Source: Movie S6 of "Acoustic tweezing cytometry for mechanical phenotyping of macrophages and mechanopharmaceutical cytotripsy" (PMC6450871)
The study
The authors attach gas microbubbles (MBs) to integrins on cultured mouse peritoneal macrophages through RGD peptide, and push on the bubbles with ultrasound (US) to probe or mechanically perturb the cells. Some macrophages have ingested rod-shaped crystal-like drug inclusions (CLDIs) of the antibiotic clofazimine, isolated from the spleens of drug-fed mice.

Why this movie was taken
It belongs to the set using longer, higher-pressure pulses (ten 500 ms pulses, one per second, 0.07 MPa, 1.25 MHz, transducer at 45° to the horizontal). This is the CLDI-loaded macrophage with an attached MB; companion movies show CLDI-loaded cells without MB, and control and soluble-drug-treated cells with and without MB. Bright field, single panel, no fluorescence. Blue arrow: MB; pink outline: CLDI. These are added annotations and may not be updated in every frame. Printed clock from -1 s to 9.8 s (109 frames, so about 0.1 s apart), with a US ON/OFF label. Scale bar 10 µm.

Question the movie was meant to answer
What, if anything, happens to the bubble, the crystal and the cell before, during and between the ultrasound pulses?

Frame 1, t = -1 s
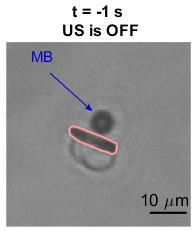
A single mouse peritoneal macrophage rests here before any ultrasound, carrying a drug crystal and a gas microbubble tethered to its surface. The crystal, about 13 µm long, spans roughly the full width of the cell. The visible part of the cell is a rounded, refractile margin bulging from one flank of the crystal, with no obvious spread lamella. A macrophage that takes up so long and rigid a body probably has to drape its membrane and actin cortex tightly around it, but bright field cannot show the enclosing membrane or the cytoskeleton.

The bubble, about 6 µm across, sits against the opposite flank of the crystal. Its RGD coating binds integrins, which in adherent cells connect through adaptors such as talin to cortical actin. A force on the bubble should therefore load the receptors and cortex, and perhaps the crystal if the cortex is coupled to it. Gas is highly compressible, so ultrasound acts far more strongly on the bubble than on the cell.

The coming pulses ask whether that linkage holds, stretches or breaks, and whether crystal and cell move with the bubble. For now the bubble is round and in place, giving the unforced reference; a single frame cannot show whether the cell is already moving.

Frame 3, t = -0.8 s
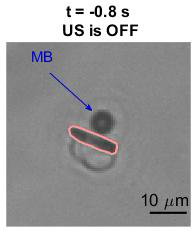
The macrophage, its crystal and the tethered bubble all hold still over these 0.2 s without ultrasound: the bubble keeps its size and its place against the crystal's flank, and the cell margin keeps its contour. That begins to answer what the first frame could not, since no drift or shape change is visible before any force is applied.

Stillness fits a bubble held by the cell, because a free gas bubble this size would be expected to rise or wander in the medium. It does not prove integrin binding, though, as a bubble resting against a surface could also look steady for so short a time. Macrophage ruffling and cortical remodelling generally take seconds to minutes, so a quiet outline here says little about how active the cortex is. It does mean that abrupt movement at pulse onset could be credited to the ultrasound rather than to the cell's own motion.

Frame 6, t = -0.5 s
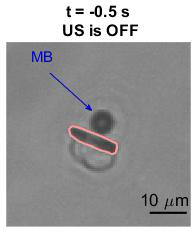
The macrophage, crystal and bubble stay at rest without ultrasound, so the quiet baseline now covers half a second, about the length of one coming pulse. The bubble keeps its diameter, its sharpness and its place on the crystal's flank, and the cell margin keeps its contour.

The unchanged focus strengthens the case that something holds the bubble. By a Stokes estimate, a free gas bubble about 6 µm wide would rise at roughly 20 µm/s in water, enough to blur within this time. Buoyancy pulls on it with only about 1 pN, however, so even a few integrin-RGD bonds could probably hold it, and a surface blocking its rise would do the same. Stillness therefore says little about how strong the linkage is. The steady size also shows no measurable gas loss, so rapid shrinkage during a pulse would not simply continue a trend already under way.

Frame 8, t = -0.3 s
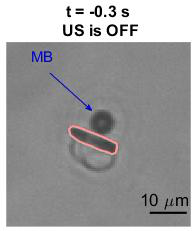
The macrophage, its crystal and the tethered bubble show no visible change over these 0.2 s without ultrasound, so the resting baseline now spans 0.7 s. The dark body of the crystal itself, not just its drawn outline, keeps its angle, and the bubble and cell margin stay in register with it.

This stillness does not mean the cortex is inactive. In other cells, integrin-bound beads jiggle by nanometres to tens of nanometres over such times as actin and myosin remodel, which would be too small to see here. Sideways steadiness is also weaker evidence for tethering than I first implied, because thermal motion would carry a free bubble this size only about 0.3 µm in 0.7 s. The lack of defocus from buoyant rise remains the better argument that something holds it.

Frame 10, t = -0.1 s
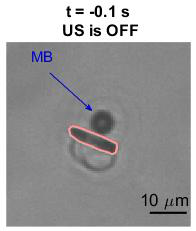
The macrophage, crystal and bubble remain at rest up to the last moment before the first pulse is due, giving 0.9 s of quiet baseline, nearly one full cycle of the coming one-per-second pulse schedule. The bubble's size and focus, the crystal's angle and the cell margin all hold. Untethered and unobstructed, the bubble should have risen by nearly 20 µm in that time, so something is clearly restraining it.

What it is attached to is less certain. No cell margin is visible on the bubble's side of the crystal, so the integrins probably sit in a thin layer of membrane and cortex over the crystal, or on cell surface hidden above or below it in this projection. The difference matters for the pulse: a bubble anchored close over a rigid crystal might move it as a unit, whereas one held by softer cortex might move while the crystal stays put.

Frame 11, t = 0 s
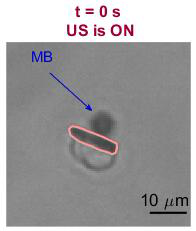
The first pulse reaches the bubble, while the macrophage and its crystal have not yet responded. In this first frame marked ON the bubble loses its crisp edge and bright centre, pales, and its image shifts about 0.6 µm toward the crystal, whose angle is unchanged, as is the cell margin's contour. Because crystal and cell stay fairly sharp, a general loss of focus is unlikely to explain this.

A free gas bubble about 6 µm wide resonates near 1 MHz, close to the 1.25 MHz drive, so it probably pulsates strongly; each cycle lasts 0.8 µs, and a camera frame would average many into blur. The exposure may also span the pulse onset and smear the bubble's first movement, and radiation force along the tilted beam could shift it in depth. One frame cannot separate these.

The bubble remains beside the crystal, so no detachment is visible. The small shift in the direction of the crystal suggests that the push is just beginning, so the crystal's stillness here says little yet about how stiffly the two are coupled.

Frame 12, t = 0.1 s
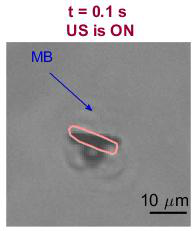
Ultrasound now drives the bubble across the crystal into the cell-body side, and the macrophage and its crystal respond. The bubble's centre shifts about 9 µm within roughly 0.1 s, far faster than macrophage crawling or actin-driven remodelling, so radiation force along the tilted beam is the likely cause; it must pass above or below the crystal. Its bright centre returns, so the pulse does not blur it steadily. Integrin-bound bubbles on stem cells moved about 4.7 µm on average under half-second pulses at about half this pressure (PMC10590420), so this is a large excursion, but not by itself proof of detachment.

The crystal's dark body pivots about 17° out of its fixed outline, nearly about its own middle, so it responds within 0.1 s of the bubble. The cell margin becomes fainter and broader, with lobes either side of the bubble. The bubble probably indents or drags the soft cortex, which turns the crystal, though direct contact or flow could do so too, and tilting or defocus could exaggerate the broadening.

The bubble remains with the cell, but whether its original integrin bonds survived is unclear; recoil after the pulse would favour an elastic tether.

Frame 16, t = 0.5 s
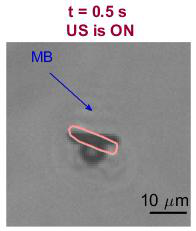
The macrophage keeps deforming under the sustained pulse, although the bubble and crystal have almost stopped moving. The bubble stays within about 1 µm of its new place on the cell-body side, and the crystal holds its tilt. At its initial speed of roughly 90 µm/s, an unrestrained bubble would have travelled some 36 µm in this time, so something now balances the acoustic push: stretched integrin-cortex links, compressed cell body, or the substrate beneath.

The cell margin changes more slowly. Its lobes fade over about 0.2-0.3 s, leaving a faint, wavy edge around the bubble. Fast displacement followed by slower shape change fits viscoelastic creep, with cortex and cytoplasm probably yielding passively. Because the bubble and crystal stay comparatively distinct, a general focus shift is unlikely, but the cell surface could have tilted out of focus. Membrane damage with loss of cytoplasm could also lower its contrast; return of the margin after the pulse would argue against that.

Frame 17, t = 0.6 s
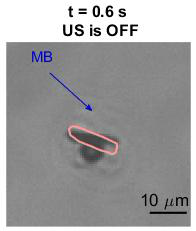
With the ultrasound off, the bubble hardly springs back: it stays on the cell-body side, only about 0.3 µm closer to the crystal, and the crystal gives back about 3° of its 17° turn. The same bubble covered some 9 µm in about 0.1 s on the way out, so most of the displacement is not held as elastic strain. The cortex has probably yielded or flowed, the original bonds have slipped or broken, or the bubble is lodged against the cell or substrate. Poor recoil does not by itself mean lost bonds: integrin-bound bubbles on stem cells also kept most of their displacement after half-second pulses, following a small elastic recovery, which was ascribed to plasticity of the integrin-cytoskeleton link (PMC10590420). Slow recoil over the rest of the gap is still possible.

The bubble does lose its bright centre and its image narrows from about 7 to 6 µm, which could mean a small shift in depth once the force ended, or less pulsation blur. The cell margin regains some contrast as short, dark, curved segments flanking the bubble. That fits partial relaxation and argues modestly against gross loss of cytoplasm, though refocusing could look similar.

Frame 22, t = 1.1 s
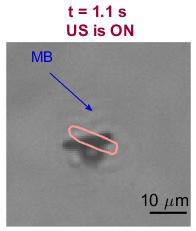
The macrophage shows no slow recoil over the rest of the pause: the bubble stays on the cell-body side and the crystal keeps its tilt, so the first pulse's displacement is largely irreversible on this time scale. The bubble's image meanwhile narrows from about 6 to 5 µm and sharpens, which could mean settling in depth or some loss of gas. The cell margin regains only a faint, lobed contour, consistent with partial relaxation of the cortex.

The second pulse then turns the crystal about 18° further in the same direction, within roughly 0.1 s, while the bubble advances only about 0.5 µm, broadens again and regains its bright centre. The crystal's two ends move in opposite directions and its projected length barely changes, which indicates mainly in-plane rotation. The bubble probably pushes or drags the crystal off-centre, creating torque, although flow around a pulsating bubble could contribute. Stepwise turning with little return suggests the surrounding cytoplasm and cortex yield more than they store elastic energy.

A small, rounded, bright-centred lobe sharpens beside the bubble. It could be cortex squeezed outward or an early bleb, but a depth change could also reveal it.

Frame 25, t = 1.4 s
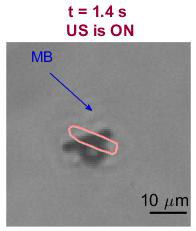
The crystal keeps turning during the second pulse, but now slowly: roughly 5-8° more in the same direction over 0.3 s, after about 20° in the first 0.1 s. The bubble stays within about 0.5 µm of its place and keeps its bright centre. A fast step followed by slow drift fits viscoelastic creep: cytoplasm and cortex around the crystal probably resist the remaining torque while yielding gradually. As the crystal swings, the bubble's push may also lose leverage on it. The crystal's projected length shortens only slightly, so rotation in the plane still dominates, perhaps with a little tilt.

The lobe beside the bubble loses its dark rim within 0.1-0.3 s, although its bright spot persists. This weakens the bleb reading, because blebs in other cells usually take seconds to tens of seconds to expand and retract. The first pulse faded the margin at a similar pace, so the surface probably flattens or shifts in depth whenever the force is sustained. Contrast alone cannot rule out membrane damage.

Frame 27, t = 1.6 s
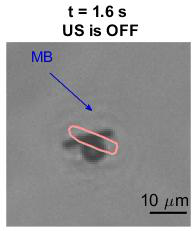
When the second pulse ends, the macrophage gives back a little of the displacement, having held almost steady through the pulse's last 0.1 s. The bubble moves roughly 0.4 µm toward the crystal, and the crystal turns back by about 3°. Both shifts are small, but their timing at switch-off fits a limited elastic recoil, while most of the rotation remains.

This return is nearly the same size as after the first pulse, when the bubble came back about 0.3 µm and the crystal about 3°, although the first pulse had carried the bubble some 9 µm and the second less than 1 µm. The elastic part of the response therefore does not scale with how far the bubble travelled. Probably only a small, late part of the load is stored in cortex and cytoplasm that the bubble presses on, and the long first excursion was yielding or slippage that stored almost nothing.

The bubble again loses its bright centre at switch-off. This repetition supports a small reversible depth shift, though buoyancy could lift the released bubble without elastic help.

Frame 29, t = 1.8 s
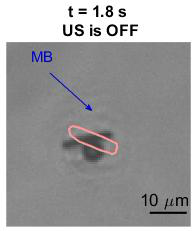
The macrophage has nearly finished its small recoil, and most of the second pulse's rotation is now retained. Over 0.2 s without ultrasound the bubble stays within about 0.3 µm of its place, and the crystal turns back by only another 1° or so, which is close to the measurement limit. A quick partial return at switch-off followed by little or no drift fits a small elastic response in the cortex and cytoplasm, with the remaining displacement held by yielded material or altered contacts.

The bubble's image changes more than its position: it narrows from about 6.5 to 5.4 µm and its edge becomes crisper, as it also did in the previous pause. That suggests a slight settling in depth, though gas dissolving after growth during the pulse could also narrow it. A free bubble this size would rise by about 4 µm in this time and should blur rather than sharpen, so buoyant escape is unlikely. The bubble is therefore still restrained after the second pulse, although integrin bonds, lodging against the cell, or a blocking surface above could each hold it.

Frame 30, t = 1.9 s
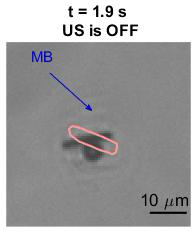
The macrophage holds its new arrangement through the last moments before the third pulse, with no measurable movement of bubble or crystal over this 0.1 s. The small recoil seen at switch-off has therefore run its course within about 0.3 s. The crystal stays roughly 30-35° from its original angle, still drawn by the outline, and the bubble remains on the cell-body side.

Any elastic part of the response was fast. What remains is either plastic, such as rearranged cortex and slipped or broken adhesions, or recovers too slowly to show in a pause this short. Active repair by actin and myosin usually takes seconds to minutes in other cells, so its absence here is not evidence of a damaged cytoskeleton. The faint cell contour near the bubble is perhaps a little clearer, but not beyond frame-to-frame variation. The next pulse thus acts on an already displaced, settled system.

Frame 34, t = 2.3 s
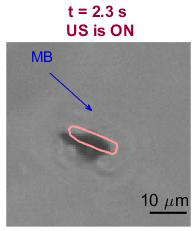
The third pulse turns the macrophage's crystal back, by roughly 25-30° toward its original angle, mostly within a single 0.1 s step; only minor shifts follow. The two ends swing in opposite directions at nearly constant length, so this is mainly in-plane rotation, though the crystal remains about 2 µm off its outlined position.

The turn happens under force, not in the pause, so ordinary recoil cannot explain it. The bubble's contact with the crystal has probably shifted, reversing the torque; alternatively, a link failed and released trapped strain. This corrects my idea that yielded material locks the rotation in: the crystal can still pivot in either direction.

The bubble becomes less distinct, merging with the crystal into a dark patch. A round, bright-centred lobe about 5 µm wide appears beside it with the turn and persists. It is probably displaced cell surface or an early bleb, but could be the bubble or another structure brought into view by a depth change.

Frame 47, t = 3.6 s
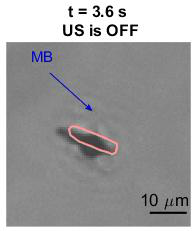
The macrophage lets its crystal turn further toward its starting angle, mainly during the fourth pulse. As the third pulse ends, the crystal holds its orientation. By 3.1 s, just after the fourth begins, one end has swung 2-3 µm while the other moves about half as far; the crystal pivots by some 15°, passing its original angle by about 5°. It then creeps back while ultrasound is still on and ends nearly parallel to its outline, so about a third of the swing is lost, suggesting limited elastic recovery.

The crystal's apparent length also grows, from about 14 to nearly 16 µm: one end protrudes a few micrometres beyond the outline while the other still reaches its far end. A rigid crystal should not lengthen, so it probably lay tilted out of the plane before and now lies flatter, although the merging bubble could extend its silhouette. The angle is restored, but the three-dimensional position is not.

The rounded lobe beside the crystal fades when the third pulse stops, returns during the fourth and fades again. This repetition within half-second intervals argues against the early bleb I suggested; cell surface displaced under load, or a depth shift, fits better. The dark patch, probably including the bubble, stays against the crystal, so the bubble shows no clear escape, but its outline is too poor to judge its integrin attachment.

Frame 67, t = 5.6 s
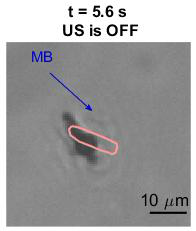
The macrophage no longer holds its crystal near the starting angle: the fifth pulse swings it away by about 40°, nearly all within one 0.1 s step by 4.1 s. It creeps only a few degrees more during the pulse and keeps this angle through the following pause. Its projected length hardly changes, so it mainly turned in the plane. The near-realignment by 3.6 s was therefore a passing orientation, not recovery. The surrounding cytoplasm and cortex apparently offer little restoring force, leaving the angle to be set by where the bubble pushes or drags.

The sixth pulse turns the crystal by at most 5-10°, mostly as a small return when it ends. Within about 0.1 s of its onset, however, the dark patch probably containing the bubble broadens and shifts about 2 µm from the crystal's flank onto the crystal, hiding its far end, which re-emerges at switch-off. The bubble probably pulsates, shifts in depth, or passes partly over the crystal, pushing with little leverage. The patch stays somewhat broader afterwards, suggesting a lasting rearrangement. The bubble shows no clear escape, but the faint cell margin leaves its integrin bonds and membrane integrity unresolved.

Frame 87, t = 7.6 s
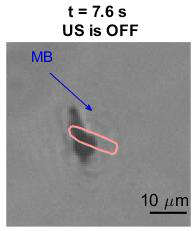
The macrophage lets its crystal swing still further from its starting angle. The seventh pulse turns it about 20° more, within one 0.1 s step by 6.1 s, at nearly constant projected length, and the angle barely changes through the rest of that pulse and the pause that follows. At 7.6 s it lies some 55° from its outline. This corrects my reading that the bubble had lost leverage: the sixth pulse's weak turning was temporary.

The eighth pulse adds no lasting rotation in this direction. Within 0.1 s the crystal's protruding end jumps about 2 µm, then swings partly back while ultrasound is still on. The dark patch rounds over the far end, which reappears at switch-off, as in the sixth pulse. This repetition suggests the bubble is still gas-filled and responsive, pulsating or shifting in depth. The partial return suggests a small elastic response in cytoplasm or cortex, on top of mostly irreversible turning. The cell margin is too faint to show whether integrin bonds or the membrane survive.

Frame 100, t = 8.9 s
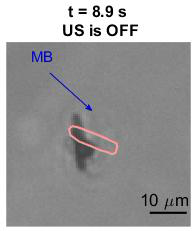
The macrophage lets its crystal slide as well as turn under the ninth pulse. At 8.1 s the crystal first swings back toward its starting angle by about 15°, its protruding end retreating 2-3 µm as the dark patch broadens; it then turns outward again while ultrasound is still on. It ends about 2 µm further along its own length, with both ends displaced the same way, and with a lasting rotation of only about 5°, to roughly 60° from its outline.

The bubble therefore still exerts torque at onset, but most of that swing is transient, as in the eighth pulse. The reversal under continuing force fits a bubble that shifts its contact, or cytoplasm and cortex pushing back as they load. That such a long body can slide suggests the material around it has yielded, though the whole cell could be shifting. The far end again becomes clearer after the pulse.

A dark bulge, probably the bubble, still flanks the crystal. A faint out-of-focus haze that entered from the edge of the field lies several micrometres away; it is probably drifting material and does not indicate bubble escape. Integrin attachment and membrane integrity remain unresolved.

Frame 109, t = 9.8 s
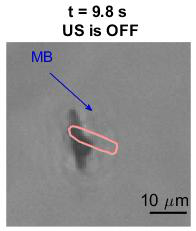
The macrophage's crystal again shifts only under force, and the tenth pulse leaves it displaced by a small amount. Nothing visible happens in the first frame marked ON. By 9.2 s the end away from the bubble has advanced about 1.5 µm, while the bubble-side end is hidden under a broadened dark patch; the crystal appears to tilt back by 5-10°. It then holds nearly still. After switch-off the bubble-side end re-emerges over about 0.3 s, but the other end stays displaced. The lasting turn is only about 3°, within error, leaving the crystal roughly 55-60° from its outline.

The part that returns fits bubble displacement or pulsation plus slight elastic recoil. The lasting part fits yielded cytoplasm and cortex, though a small out-of-plane tilt could contribute. The nearby haze vanishes without visible change in the bulge, so it was probably drifting material. The bulge suggests the bubble remains at the cell throughout, but through which bonds, and whether the membrane survives, this movie cannot show.

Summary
The macrophage holds a long, rigid drug crystal and a gas bubble targeted to integrins, so acoustic force on the bubble can load receptors, cortex and crystal. From -1 to -0.1 s all three rest. At 0 s the bubble blurs; by 0.1 s it has crossed the crystal by about 9 µm, the crystal has turned about 17° and the cell margin has broadened. The margin keeps fading until 0.5 s, and switch-off brings little recoil (about 0.3 µm and 3°), which suggests yielding or slipped bonds. The second pulse brings the crystal to about 40°, again with about 3° of recoil. The third turns it back by 25-30°, and by 3.6 s it lies near its starting angle but looks about 2 µm longer, so it was probably tilted before. The fifth pulse swings it about 40° to the opposite side by 4.1 s, the seventh about 20° more by 6.1 s, and it lies 55-60° away at 9.8 s. The cytoplasm and cortex therefore seem to provide drag and slight elasticity, but little force restoring orientation. A dark bulge, probably the bubble, stays beside the crystal.

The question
The movie answers this partly. It is clear about the crystal: nothing moves from -1 to -0.1 s, the crystal makes abrupt steps about 0.1 s into pulses (0.1, 1.1, 2.1, 3.1, 4.1 and 6.1 s), and it mostly holds or recoils slightly in the pauses (0.6, 1.6-1.9 and 9.8 s). The bubble blurs at 0 s and jumps at 0.1 s; through the first two pulses its image widens to about 7 µm and narrows to about 5 µm in the pauses, by depth shift or gas exchange. From 2.3 s it merges with the crystal, so its attachment is uncertain. The cell margin deforms from 0.1 s and is barely visible at 9.8 s; survival and membrane integrity are unanswered. In the companion movie of a crystal-loaded macrophage without a bubble (Movie S11), no crystal or cell movement is detected at any pulse onset or end, which makes the bubble the likely driver here. It is a different cell with a differently shaped crystal, so direct acoustic effects on this crystal are unlikely rather than excluded.

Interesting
1. The crystal turns both ways, ending opposite its second-pulse orientation. This is confidently seen. It could mean that surrounding cortex and cytoplasm have yielded, or that the crystal is no longer fully enclosed (uncertain). Membrane and actin labels with fast 3D imaging, with and without actin disruption, would test this and show the out-of-plane tilt.

2. The recoil after the first two pulses is nearly the same (0.3-0.4 µm for the bubble, about 3° for the crystal), although the first push was some 9 µm and the second under 1 µm. The long first excursion may be slipped links or plastic yielding that stores little elastic energy; in stem cells, bubbles still bound to integrins also keep most of their displacement after half-second pulses (PMC10590420). A crystal-free macrophage in a companion movie (Movie S8) let its bubble advance only about 1 µm in the first pulse and kept its outline. My confidence in the cause is low. Talin imaging, varied RGD density and stepped pressures could separate bond failure from cortical yielding.

3. The cell's refractile margin never recovers its starting contrast. That is clear, but flattening, tilt, defocus and leakage could each explain it. Propidium iodide uptake, calcium imaging and minutes of follow-up would distinguish injury from shape change and show whether the cell repairs itself.

